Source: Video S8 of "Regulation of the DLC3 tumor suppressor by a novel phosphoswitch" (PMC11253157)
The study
The authors examine how DLC3, a GTPase-activating protein that switches off Rho, is regulated and localised in human MCF7 breast cancer cells, and what it does during cell division.

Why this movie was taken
To test whether endogenous DLC3 affects Rho activity during cytokinesis. MCF7 cells stably expressing GFP-AHPH, an anillin-derived sensor of active (GTP-bound) Rho, were transfected with DLC3 siRNA #2 and filmed 72 h later during a representative division; a control-siRNA movie exists for comparison. Left panel (GFP): GFP-AHPH, in grey. Right panel (Actin): F-actin stained with the live dye SPY650-FastAct, in grey, same field. Live imaging on a spinning disk confocal, 63x objective. The printed clock is hh:mm, from 00:00 to 01:30 over 19 frames, so about 5 min apart. Scale bar 10 µm.

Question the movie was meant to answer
Where and when does the active-Rho sensor signal appear as a DLC3-depleted cell divides, and how does it relate to F-actin?

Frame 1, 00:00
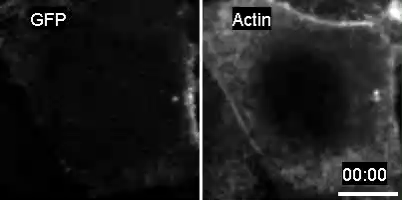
The system is an MCF7 epithelial cell, depleted of DLC3 and still in contact with neighbours, whose Rho and actin cortex are being followed towards division. Rho cycles between an active GTP-bound and an inactive GDP-bound form. In dividing animal cells generally, Ect2 activates it at the equator after anaphase onset. There it drives formin-based actin assembly and, through ROCK, myosin II contraction, which together pull in the furrow. GAPs such as DLC3 speed GTP hydrolysis and so can limit how strong, wide or long-lived the active zone is. Losing one could therefore enlarge or prolong it; this single cell can suggest that, but only comparison with controls can test it.

The cell has not begun to divide. It is broad and angular rather than rounded, its F-actin lines the borders and fills a cytoplasmic meshwork, and a large actin-poor centre is probably the intact nucleus, although no DNA marker confirms this. AHPH is near background over most of the cell but concentrated along one lateral border that also carries F-actin, so active Rho is probably enriched at that cell–cell contact, in either cell or both. The opposite border is actin-lined but carries little sensor. The neighbour beyond it has almost no sensor even in its cytoplasm, about a quarter of this cell's level, so it probably does not express AHPH; sensor at that contact would come from this cell alone, and the two borders cannot be compared directly. A small spot beside the lateral contact carries both signals, perhaps a vesicle or membrane fold. No equatorial zone exists yet.

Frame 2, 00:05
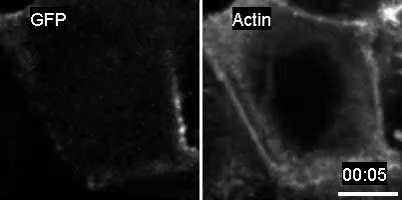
The cell is pulling in the border where Rho is active, possibly the first step of mitotic rounding, while the rest of its outline largely holds. This lateral border has moved inward by about 2 µm in 5 min, and its F-actin now forms a straighter, more distinct line. AHPH stays on the same border but is uneven, with bright foci in its lower half and a weaker upper part, so active Rho has probably become more clustered there. Local Rho–ROCK–myosin contraction could draw the edge in, although a neighbour's movement or a slight focus shift could also contribute.

The area just outside this border is now dark in both channels, so my earlier reading of it as a cell–cell contact is less secure; it may be partly a retracting free edge. The opposite border carries clear F-actin but almost no AHPH. The actin-poor centre persists and the cell remains angular, with no equatorial Rho zone. The small spot near the border is no longer visible.

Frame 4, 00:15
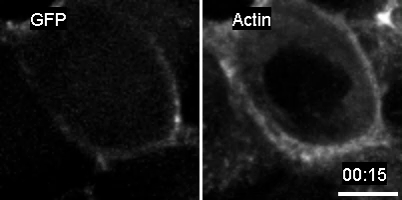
The cell is now rounding for mitosis: it draws in its corners and gathers F-actin into a continuous cortex. Its base firmed up first, as diffuse actin became a thick band by 00:10. The lateral and opposite borders then bowed into a smooth oval by 00:15, which supports the earlier guess that the inward pull was the start of rounding. In HeLa cells, Ect2 exported from the nucleus in prophase drives rounding through RhoA, ROCK and myosin II, with osmotic pressure also contributing (PMC3763371); a similar pathway probably acts here.

AHPH fits that picture. At 00:10 it was clustered on one lateral border but already ran weakly along the base, two to three times the cytoplasmic level. By 00:15 the basal signal has tightened into a line and a fainter one is appearing up the opposite side, so active Rho has probably spread around the cortex. The brightest focus remains low on the original border, and the actin-rich base carries only modest sensor. Tapered points at the lower corners probably still hold neighbours or substrate.

The actin-poor centre has become shorter and wider without growing (about 125 µm²), so it was probably deformed as the cell rounded; whether the nuclear envelope has broken down cannot be told. There is still no equatorial zone.

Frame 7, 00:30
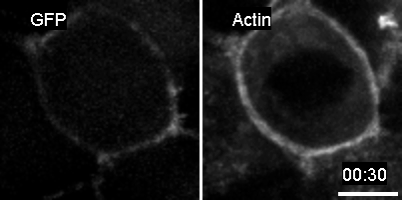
The cell has nearly finished mitotic rounding, and its cortex has become a closed, even shell, probably prometaphase or metaphase. The thick, patchy F-actin along the base and opposite side thinned and evened out by 00:25. The upper corner on that side was last to give way, so by 00:30 a smooth F-actin line separates the cell body from the actin-rich material left outside. Actomyosin tension probably compacted this cortex as the cell drew in.

Active Rho now appears weakly around most of the outline. AHPH is strongest at the lower lateral corner, along the base and at the remaining attachment points, where short spikes resemble retraction fibres. Folded or overlapping membrane, including a neighbour's, could add to those bright spots. The lateral focus dimmed by about a third after 00:15 but stayed within about 2 µm of this corner while the cell changed shape around it. This is therefore a persistent site, probably tied to an attachment the rounding cell keeps, and not a patch wandering over the cortex.

The actin-poor centre now has a blurred edge, consistent with a spindle region but unproven. No equatorial Rho zone or furrow has formed, as expected before anaphase.

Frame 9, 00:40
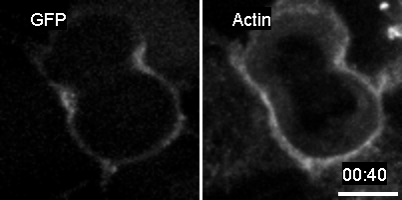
The cell has entered anaphase and begun cytokinesis: active Rho has gathered into the equatorial zone that was missing until now. At 00:35 the cell was still rounded, with weak AHPH around its cortex and its brightest focus still at the lower lateral corner. By 00:40 AHPH marks two opposite patches, each about 5 µm long, where the cortex indents, and the waist has narrowed from roughly 21 to 13.5 µm. These are probably two cuts through one ring. Zone formation and early ingression both fell within this 5-min gap, so their order is unresolved.

Ect2, recruited by centralspindlin, probably activates Rho here. AHPH in the patches is three to four times that of the cortex beside them, whereas F-actin thickens at both sides by only about a third and is just as bright along the base. The sensor therefore marks the equator much more selectively than actin does. The neighbour on the deeper side, which expresses the sensor, already fills the notch, so its membrane may add to the signal there; the neighbour on the shallow side lacks sensor, so that patch belongs to the dividing cell. Attachment to that neighbour may hold back the shallow side.

The upper pole bulges with a diffuse actin rim and almost no AHPH, perhaps from polar relaxation or cortical tilt; the lower pole keeps weak sensor. The actin-poor centre now stretches through the waist, consistent with an elongating anaphase spindle.

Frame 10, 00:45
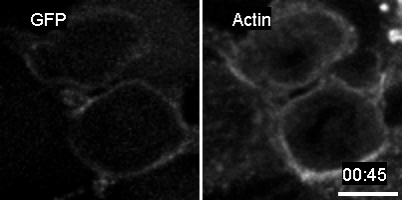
The cell has driven its furrow almost or fully through: the roughly 13.5 µm waist present at 00:40 has given way to two daughter outlines. Closing that distance within 5 min implies that the opposite sides approached at 2–3 µm/min on average, probably through Rho–ROCK–myosin constriction of the ring. A narrow gap separates part of the new faces, but a bridge could lie where they still meet or out of plane, so abscission cannot be inferred.

On the deeper side an actin-bordered wedge fills the cleft. Its interior carries about twice the daughters' cytoplasmic AHPH and nearly the level of the neighbour on that side, so it is probably this neighbour, which has followed the furrow inward and kept the epithelium closed.

The two broad AHPH patches have dispersed. Thin sensor signal follows the new faces, while a bright cluster remains beside the formerly shallow side, where residual ring or folded membrane could hold it. F-actin is thinner on these faces than along the lower daughter's base, so the cortex is still uneven. The upper daughter now has a sharper actin rim and faint AHPH, suggesting that its bulging pole is regaining cortex.

Each daughter has an actin-poor interior; the lower one's dark band may be segregated chromosomes. Active Rho has not stayed locked in the initial patches.

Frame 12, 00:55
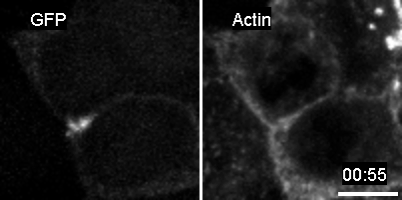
The daughters are now sealing against each other and relaxing out of mitotic shape, while active Rho collapses to one end of their new interface. The gap between them had mostly closed by 00:50, and its last small pocket was gone by 00:55, leaving a single F-actin line about 11 µm long, probably two apposed cortices forming a new contact. AHPH ran about 8 µm along this interface at 00:50, then condensed into a brighter wedge of about 5 µm at the formerly shallow side, its brightest point since anaphase began. Furrowing mainly from the opposite side, where the neighbour had entered, could have left the ring remnant or midbody there. The wedge is large for a midbody alone, so folded membrane or Rho at the new junction may contribute.

F-actin joins in a Y at this vertex and has begun to thicken under the AHPH peak by 00:55, but less than twofold over the rest of the interface where AHPH rises several-fold. A brief actin spot at the other end of the interface lacked AHPH. The lower daughter's base keeps weak AHPH, dimmer at 00:50 and then spread into a broader band, and its sharp actin band has loosened into a diffuse meshwork as the cell widens, consistent with mitotic exit and respreading. Abscission remains unresolved.

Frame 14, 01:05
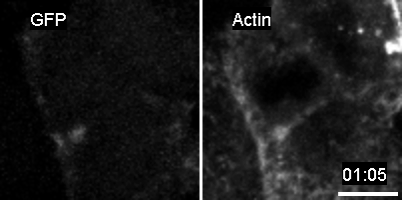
The daughters are dismantling what is left of the division cortex, and active Rho at the vertex is declining and separating into two small sites. At 01:00 the AHPH wedge was still bright, with nearly its earlier total signal, but already uneven. By 01:05 that signal had fallen by almost half and lay in two foci about 3.5 µm apart, which supports the suspicion that it was more than a midbody. The outer focus sits on the lateral border. The inner one overlaps the F-actin that was thickening there at 00:55 and is now a compact spot, so actin persists at this site while sensor fades. This spot could be a midbody or ring remnant, or a maturing junction; abscission remains unresolved.

Falling Rho activity would let cortical tension drop. Consistently, the notch on the lateral border has nearly straightened, and actin meshwork now fills much of the lower daughter's formerly dark interior. The interface had lengthened to nearly 15 µm by 01:00, and its far part then frayed. Faint AHPH near the lower daughter's far border, present since 01:00, may mark new contacts. The upper daughter's more compact dark centre could be a re-forming nucleus. Slight focus change may contribute to the fading.

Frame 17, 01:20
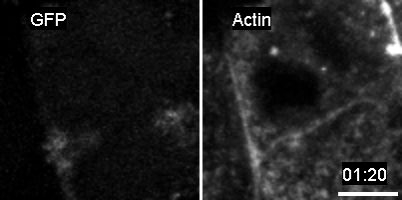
The daughters are building an epithelial contact, and active Rho is shifting from the inner division remnant towards the contact's two ends. Their F-actin interface has lengthened from about 15 to 19 µm and the frayed far part has become a thin, continuous line, probably through junction assembly and spreading.

The inner remnant broke up first: by 01:10 its F-actin spot had stretched along the interface, and its AHPH then faded to a haze. This favours maturing junction or dispersing ring over a stable midbody, though a midbody could have left the focal plane. The outer focus instead persisted and, between 01:15 and 01:20, nearly doubled in area into a patch along the lateral border near the vertex. The neighbour across that border lacks sensor, so this signal belongs to the daughters. At the other end, AHPH foci scattered along the lower daughter's far side at 01:10 gathered into one patch by 01:20. Rho decline was therefore local. Junctions are a prominent site of AHPH in Caco-2 epithelia, where RhoA and ROCK support junctional contractility (PMC5629210), but overlapping membrane could contribute.

The middle of the interface carries F-actin with little AHPH. The upper daughter's persistent actin-poor centre is probably its nucleus; meshwork hides the lower one's. Abscission remains unresolved.

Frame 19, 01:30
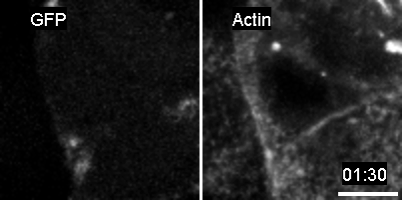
The daughters are consolidating their contact, and active Rho remains concentrated at its two ends. At the vertex the AHPH total stays as high as during the 00:55 wedge, although more spread out. By 01:25 the patch has sharpened into a rounded spot about 2.5 µm wide with a streak below it, and by 01:30 into two foci about 4 µm apart. The rounded spot is small enough to be a midbody remnant, reopening that option at the outer site, but folded membrane could look similar.

The lateral border here has moved inward by roughly 2 µm while internal actin spots moved less, so local actomyosin tension or a pushing neighbour is more likely than drift. Mid-interface F-actin is straighter and crisper, still with little AHPH, but its line now fades into meshwork before the vertex. The contact has stopped lengthening, at 19–20 µm. At the far end, AHPH has thinned into a curved line, suggesting junctional or folded membrane.

A bright AHPH spot high on the lateral border, faint at 01:25, lies at the very edge of the field at 01:30; it may simply have moved into view, so its meaning is unclear. Abscission remains unproven.

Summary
Active Rho directs actin assembly and, through ROCK, myosin tension; where it acts decides which part of the cortex contracts. At 00:00 this DLC3-depleted cell was angular, with AHPH concentrated on one lateral border. By 00:15 it was rounding: F-actin formed a continuous cortical shell and AHPH spread weakly around it, with one lateral corner staying brightest until 00:35. Rounding was nearly complete at 00:30. Between 00:35 and 00:40 AHPH gathered at two opposite equatorial sites as the waist narrowed from 21 to 13.5 µm, probably after anaphase activation by Ect2. By 00:45 two daughter outlines were present, a neighbour had probably followed the deeper side of the furrow, and the zone had dispersed, leaving a cluster at the other side. By 00:55 the daughters had sealed into one interface, with AHPH condensed at that end. It dimmed and split by 01:05 while the mitotic cortex gave way to actin meshwork. The interface grew from about 11 µm at 00:55 to 19 µm at 01:20, and AHPH then strengthened at its two ends until 01:30. Abscission was never resolved.

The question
The movie answers where and when clearly for this cell, within 5 min. AHPH was patchy at one border before division (00:00), weakly cortical during rounding (00:15–00:35), equatorial at 00:40, dispersed along the new faces by 00:45, and at one or both interface ends later (00:50–01:30). Its relation to F-actin is only partial overlap: at 00:40 AHPH rose three- to fourfold at both furrow sides while F-actin rose by about a third and was as bright at the base; at 01:30 the mid-interface carried actin but little AHPH.

In the study's control cell, AHPH also marked both furrow sides, then a compact focus at one end of the interface, which was gone 20 min after furrowing was first seen. Here the inner remnant faded within 30 min, but AHPH at the outer vertex was still bright at 50 min; a cell with the other DLC3 siRNA kept a bright focus for at least 45 min. DLC3 loss could therefore prolong active Rho at the division site. This is one cell per condition, the control has brighter cytoplasmic sensor, and the late vertex signal may be a junction, so many quantified cells are needed.

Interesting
1. The furrow was asymmetric: one side cut deeper at 00:40, and AHPH persisted at the shallower side. The control's focus also ended at one end of its interface, so this need not reflect DLC3 loss. Neighbour adhesion may anchor that side and position the midbody. The asymmetry is fairly certain, its cause is not. Test with z-stacks, E-cadherin and midbody markers, and ablation of neighbour contacts.

2. At 00:45 an actin-bordered wedge fills the cleft on the deeper side. Its interior has about twice the daughters' sensor level and nearly that of the adjoining neighbour, so it is probably the neighbour following the furrow; a neighbour likewise fills a furrow in the control. Moderate confidence, because out-of-focus signal could contribute. Test with mosaic membrane labels.

3. After division, AHPH sat at the ends of the new contact (01:20–01:30). Rho could tension junction vertices while the middle matures. However, anillin's C-terminus also binds PIP2-rich membrane through its C2 region and septins through its PH domain (PMC12013513), and folded membrane would brighten it. A midbody is also possible: in companion AHPH movies with a bridge label, probably tubulin, the bridge lasts over 3 h, so abscission may lie well after this recording. The pattern is moderately certain, the function a guess. Test with Rho-binding-dead AHPH, midbody and membrane markers, myosin imaging, and laser cuts at vertex and middle.

